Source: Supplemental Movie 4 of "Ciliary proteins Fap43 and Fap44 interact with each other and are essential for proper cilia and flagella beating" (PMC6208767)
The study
The authors study Fap43p and Fap44p, two conserved WD-repeat proteins, in the ciliate Tetrahymena thermophila. They make knockout cells and compare swimming and cilia with those of wild-type cells.

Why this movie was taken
To look directly at cilia beating in a live cell with the FAP43 gene knocked out (FAP43-KO), for comparison with a similar movie of a wild-type cell. The cell was partly immobilized in 10% Ficoll on a poly-lysine-coated slide. It is a single grey-scale transmitted-light view with no fluorescent marker, showing part of one cell and its edge. It was taken with a 63x oil lens and a high-speed camera; the stated recording rate is 200 frames/s (5 ms per frame if no frames were dropped). No clock, label or scale bar is visible in the frames supplied.

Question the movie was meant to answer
How do the cilia move in a cell without Fap43p, in waveform, extent of stroke and position relative to the cell surface?

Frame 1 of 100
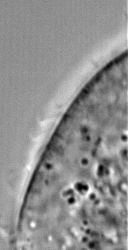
This is one flank of a living *Tetrahymena*, probably lacking Fap43p, whose cilia row through the medium from rows of basal bodies anchored in the cortex. In each cilium, dyneins slide the nine outer doublet microtubules against one another, and local control of that sliding turns it into bending. In wild-type cells a stiff cilium makes a power stroke in a plane perpendicular to the cell surface, from anterior to posterior, then returns bent in a plane parallel to the surface, and neighbours beat in metachronal waves [PMC9776847]. Other work places Fap43p and Fap44p in the tether that holds the motor domains of the two-headed inner-arm dynein I1 (dynein f) to the doublet, so their loss should disturb bend shape more directly than the ability to move. The 100 frames span about half a second, enough for several beats at normal rates.

Here the cell is intact, with a smooth cortex and a granule- and vesicle-filled cytoplasm. The even pale band along the cortex is mostly the optical halo of the cell edge, so it cannot be read as a layer of lying cilia. The cilia that can be made out are a few short, hooked segments just leaving the mid-flank cortex and small dark pieces beside it farther up. These could be cilia starting to lift or cilia crossing the focal plane; one frame cannot separate them, nor show beating.

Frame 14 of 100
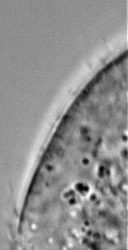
These cilia are actively beating and can swing well clear of the cell, so if Fap43p is missing, the axoneme still slides its doublets and turns sliding into large bends. Mid-flank cilia lift from the low pose and stand out as long, nearly straight shafts by frames 3 to 5; they then sweep up the flank and lean as steep arcs at frames 8 to 10. By frames 12 to 14 they are low, and dark dots beside the cortex move down the flank, opposite to the sweep. In other work the recovering cilium swings back in a plane parallel to the surface [PMC9776847]; seen from the side, such a shaft would be viewed partly end-on, which probably explains the dots. So one power stroke and the start of its recovery are visible, not yet a whole beat.

Farther up the flank a dark tip leaves the cortex at frame 2 and moves outward through frame 5, and cilia at the lower end still project when the mid-flank is down, so phase differs along the cell. Outer-arm dyneins probably supply much of the drive; any bending defect needs the wild-type comparison.

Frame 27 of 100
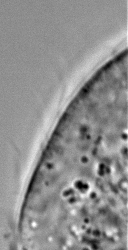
These cilia finish recovery and make a second stroke, so the axonemes cycle repeatedly. The dark dots of the folded shafts travel down the flank through frames 15 to 18; hooked shafts leave the mid-flank cortex at frames 18 to 19, stand out by frames 21 to 22, and by frame 25 reach far into the medium as long arcs. By frame 27 they lean steeply up the flank, so this far-reaching swing is the power stroke and the low return along the cortex the recovery. In frame 25 the distal shafts trail the bases, as expected if drag in Ficoll resists the dynein-driven base, though altered bend propagation could look similar.

Similar poses return after roughly 16 to 18 frames, or 80 to 90 ms if no frames were lost. The recovering dots move about twice as far per frame at frames 13 to 15 as at 15 to 18, however, so lost frames probably make this period too short. The dark tip on the upper flank leaves the cortex again at frame 17, just before the mid-flank, and lower shafts stand out at frames 23 to 25, after it. Power strokes therefore start progressively lower along the flank, against the direction of tip sweep.

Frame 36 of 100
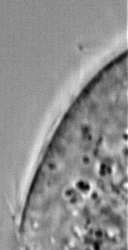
The mid-flank cilia finish their swing and return toward the cortex, while cilia elsewhere remain extended. A straight shaft still stands out at frame 29 and shortens through frames 30 and 31; from frame 30 dark dots creep down the flank close to the cortex, and by frame 36 thin shafts lie nearly parallel to the surface. The folded cilia are thus carried back low, opposite to the power stroke, presumably as dynein activity switches to the other side of the axoneme and the bend travels tipward. Seeing parts of the shafts end-on suggests that the return is partly out of the viewing plane.

On the upper flank, shafts stand tall at frames 30 to 31. Another cilium there completes its own recovery, its dark tip sliding down along the cortex through frame 32, then swings outward through frames 33 to 36. The same excursion occurred at frames 2 to 5 and 17 to 20, so this is one cilium site starting its power stroke rather than a drifting particle. Shafts at the lower end lean along the flank at frames 32 to 36, after the mid-flank has folded. Upper cilia thus lead and lower ones lag the mid-flank, although the tall upper shafts show that not every cilium fits this order.

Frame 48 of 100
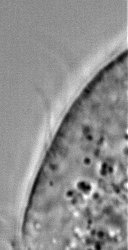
Mid-flank cilia complete their low recovery phase and make a third power stroke, so the axonemes still switch repeatedly between opposite bends. Dark dots continue down along the cortex through frames 37 to 39, hooked segments then lift from it at frame 39, and straight shafts stand out by frame 41 and swing up the flank through frame 48. The granules keep their spacing meanwhile, so this motion is ciliary.

By frame 48 one cilium is steeply inclined at its base with its outer part bent backward. This repeats the lag seen in the second stroke, again fitting drag on a driven shaft or altered bend propagation. Mid-flank cilia emerge about 21 to 22 frames after the second stroke, near 9 to 10 Hz; Ficoll may slow the beat, so this alone cannot be assigned to Fap43p loss.

The upper-flank tip that left the cortex near frame 34 continues outward through frame 38 and fades by frame 40, just as mid-flank shafts emerge. The upper cilium therefore starts about six frames before the mid-flank, a longer lead than in the first two strokes.

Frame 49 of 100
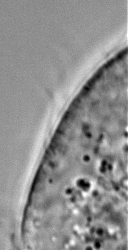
The mid-flank cilia are ending their third power stroke and folding toward the cell. Over this single step the outer part of the bent cilium comes closer to the cortex, leaving a short dark segment with a faint distal trace, while the longer shaft above it also becomes shorter in view. Bending toward the surface would do this, as would leaving the focal plane, so one step cannot separate them.

The whole cell also moves slightly up the flank: cortex and granules shift together with their spacing kept, so this is displacement of the body rather than cytoplasmic streaming. The body has jumped back and forth by similar amounts since the movie began, every two to three frames and far faster than the beat, so this is vibration of the preparation or microscope rather than a response to these cilia. The cilium's approach to the cortex remains after allowing for that shift.

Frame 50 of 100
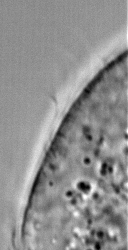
The mid-flank cilia are leaving the power stroke and beginning to fold for recovery. The cilium that was bent backward at frame 49 now has much of its visible shaft lying close to the cortex, pointing up the flank, with a short outer part still hooked away from it. That segment moves inward even after allowing for the body's shift, so bending contributes, although part may also leave focus. The base has thus reached the end of its swing while the tip still trails; the reversal that follows would require dynein-driven sliding to switch sides. The longer shaft above it has almost vanished, whereas a cilium at the lower end shows more of its length along the flank, so their phases still differ.

The cell body has moved back down the flank by about as much as it moved up in the previous step, its granules keeping their spacing. This completes one cycle of the regular vibration and says nothing about ciliary force.

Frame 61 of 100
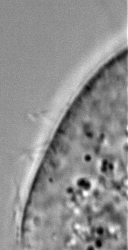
The mid-flank cilia make their recovery and begin a fourth outward stroke, so dynein activity keeps alternating between opposing sides of the axoneme. The hooked cilium is down by frame 53; from frame 54 dark dots slide down along the cortex, the folded shafts being carried back opposite to the sweep. Hooked segments lift at frames 59 to 60 and project clearly at frame 61, about 20 frames after the third emergence, which supports about 10 Hz. The recovery takes some nine or ten frames, close to half the beat.

Cilia at the lower end are still finishing their previous stroke. Their long, nearly straight shafts lean up the flank at frames 55 to 57, hook at frame 58 and fold by frames 60 to 61, repeating what the mid-flank cilium did at frames 48 to 52. The lower end therefore lags by about eight frames. On the upper flank the dark tip leaves the cortex at frame 55 and moves outward through frame 58, five or six frames before the mid-flank lifts. Together these fit a wave of power-stroke onset passing from upper to lower flank, against the tip sweep, a local antiplectic pattern, although cilia from different rows may be compared.

The body's rapid jitter continues unchanged and is much faster than the beat.

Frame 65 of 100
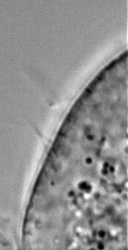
The mid-flank cilia carry their fourth stroke from emergence into the power phase, with the shafts turning mainly about their bases, so the axonemes still hold a fairly straight form while dynein-driven sliding concentrates bending near the cortex. Hooked segments at frame 61 give way by frame 63 to two long shafts, and by frame 65 shafts at the same sites lean about 20° farther up the flank. If these are the same cilia, that turn takes roughly 10 ms at the stated rate. Both nearly vanish at frame 64, probably from a brief focal change or out-of-plane motion, so their identity is not certain.

Standing-out poses recur 19 frames after the third stroke, again near 10 Hz. At the lower end, the shafts pressed along the flank at frame 61 are replaced by segments well off the cortex at frames 64 to 65, so phase still varies there. The body keeps jittering down, up and down, supporting vibration.

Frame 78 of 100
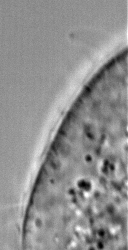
The mid-flank cilia finish their fourth power stroke and fold into recovery, presumably as active sliding shifts to doublets on the opposite side of each axoneme. Long arcs curving back from the sweep are still visible at frame 68; the shafts lie steeply along the cortex at frames 69 to 71, and through frame 78 dark dots and thin lines move down the flank close to it. The outward swing and fall are therefore brief, while the low return takes roughly half of a beat.

At the lower end, a long shaft leans along the flank at frames 74 to 76 and begins to fold at 77, about 20 frames after the similar pose at frames 55 to 57. Since the mid-flank made this move at frames 68 to 70, the lower end again finishes its stroke about seven frames late.

On the upper flank, the dark tip leaves the cortex at frame 75 and by frame 78 joins a faint arc reaching back to a base farther up. This identifies it as the tip of a cilium that recovered pointing down the flank and is now swinging out, about 20 frames after it last did so. Upper cilia start first and lower ones last, so the delay again runs against the tip sweep. Without the wild-type cell, none of this can be assigned to Fap43p loss.

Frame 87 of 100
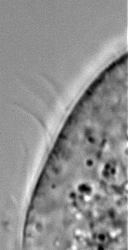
Most mid-flank cilia begin a fifth stroke, so their axonemes again leave the low recovery pose and drive long shafts outward. Short segments emerge at frames 81 to 82, straight shafts stand nearly perpendicular to the cortex at frame 83, and by frames 85 to 87 several neighbours lean up the flank as long arcs. Emergence near frames 41, 61 and 82 keeps the beat near 10 Hz.

At frame 87 the outer part of the clearest shaft curves back from the sweep, as in the earlier strokes. Distal lag is therefore a recurring feature of the power stroke, probably from viscous drag, though weaker or delayed distal bending could contribute.

These neighbouring shafts make similar arcs, so they are closely coordinated, but a cilium at the upper edge of the group does not join them. Its dark dot is still creeping down along the cortex through frames 83 to 87, whereas in the second and third strokes it finished recovery almost together with them. It has fallen several frames behind, so coupling between neighbours is not rigid. At the lower end, a shaft standing out at frame 80 leans up the flank at frames 83 to 84, only about nine frames after a shaft just below it did so at 74 to 76, so neighbours there are also out of step.

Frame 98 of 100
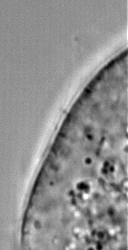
The mid-flank cilia end their fifth power stroke and enter recovery, presumably as dynein activity switches sides. The long arcs of frame 87 are down to steep segments near the cortex by frame 89, so folding, partly perhaps loss of focus, takes about 10 ms at the stated rate. Thin shafts lie along the surface at frame 91, and by frame 98 fine dark lines run nearly parallel to the cortex while dots move down the flank, confirming a low recovery pose.

The delayed neighbour just above them now makes its power stroke alone: it projects at frame 90, stands as a curved shaft at frames 92 to 94 and fades by frame 96. Its bend and reach resemble those of the others, but it starts roughly seven or eight frames (35 to 40 ms) later, more than a third of a beat. This cilium still beats fully; what has slipped is its timing relative to its neighbours.

Farther up, a separate dark tip slides down along the cortex through frames 90 to 95, leaves it at frames 96 to 97 and moves outward by frame 98, while the fading shaft is still faintly visible beside it. This site has started a stroke once per beat, near frames 2, 17, 34, 55 and 75, so it is a cilium beating about every 20 to 22 frames in the later strokes. Any Fap43p-dependent timing defect still requires the wild-type comparison.

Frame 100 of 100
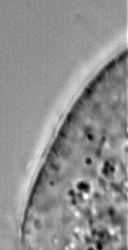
The mid-flank cilia stay in low recovery while a cilium on the upper flank has begun its next power stroke, so the axonemes are still cycling at different phases as the movie ends. Fine shafts remain nearly parallel to the cortex, and the dark dot beside it moves a little farther down the flank and fades into an elongated streak, as expected of a folded cilium still being carried back. A blurred bulge beyond the cortex on the lower flank at frame 100 may be the first sign of a sixth stroke, which a beat near 10 Hz would predict about now, but one frame cannot establish it.

The dark tip off the upper flank moves rapidly outward and fades into a faint arc, the same outward swing that this site has made once in every beat.

Overall, these cilia make repeated, wide strokes with low recoveries. If Fap43p is absent, it is not essential for beating; subtler defects of waveform, rate or coordination between neighbours need the wild-type comparison.

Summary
The cilia along this *Tetrahymena* flank beat repeatedly throughout the roughly half-second movie. Known axonemal mechanics explain the cycle: dyneins slide the doublets, restraints turn sliding into bending, and activity alternates between opposite sides. Mid-flank cilia emerge near frames 2–3, 19, 41, 61 and 82. The later intervals, 20–22 frames, give about 9–10 Hz at the stated rate; the first, 16–17 frames, is probably shortened by lost frames, because the preparation's steady vibration is also out of step there. Each time, long shafts rise, sweep up the flank and fold within about 40–50 ms, then return low along the cortex in the opposite direction for about half the beat, often seen as dark dots moving down the flank (frames 30–40, 54–60, 71–80). Power strokes usually start on the upper flank first, then mid-flank, then at the lower end, against the tip sweep. The upper lead over the mid-flank is one or two frames at first and about six later. The cell stays intact and attached; its rapid jitter is vibration.

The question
The movie answers it partly. If this is the FAP43 knockout, its cilia still make wide strokes. Shafts stand nearly perpendicular to the cortex at frames 41 and 83, lean along the flank at frames 27, 65 and 87, and recover almost parallel to the surface at frames 36, 78 and 98–100. Their outer part often curves back against the sweep (frames 25, 48, 68, 87). The stroke is neither absent nor permanently confined near the cell, and the low return resembles the surface-parallel recovery described for wild-type *Tetrahymena* [PMC9776847]. Reported wild-type rates, about 42 Hz [PMC9776847] and 21 ± 9 Hz for bead-bound cilia [PMC12517402], are higher than here, but conditions differ and Ficoll is viscous. Without a wild-type cell under matched conditions, I cannot say whether amplitude, bend shape, recovery height, frequency or coordination is altered, and the genotype is inferred.

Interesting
One cilium at the upper edge of the mid-flank group slips behind its neighbours. It emerges almost with them at frames 19 and 41, about three frames late in the fourth stroke, and seven or eight frames late in the fifth (frames 88–90 against 82), with a similar stroke. The slip is fairly secure; its cause is not. Weakened coupling without Fap43p or normal variability in Ficoll could both produce it. Longer recordings with phase maps of knockout, wild-type and rescued cells would distinguish them.

A dark tip leaves the upper-flank cortex once in every beat (frames 2, 17, 34, 55, 75, 97), after sliding down along it, and at frame 78 joins an arc to its base. It is a cilium starting its power stroke, and its end-on appearance suggests a three-dimensional path; confidence is moderate. High-speed multiplane imaging of single cilia would test this.

The distal shaft lags in most power strokes. Ficoll drag would make this diminish at lower viscosity, whereas weakened distal bending without Fap43p might leave it in place. Curvature could be traced across several viscosities in wild-type, knockout and rescued cells.

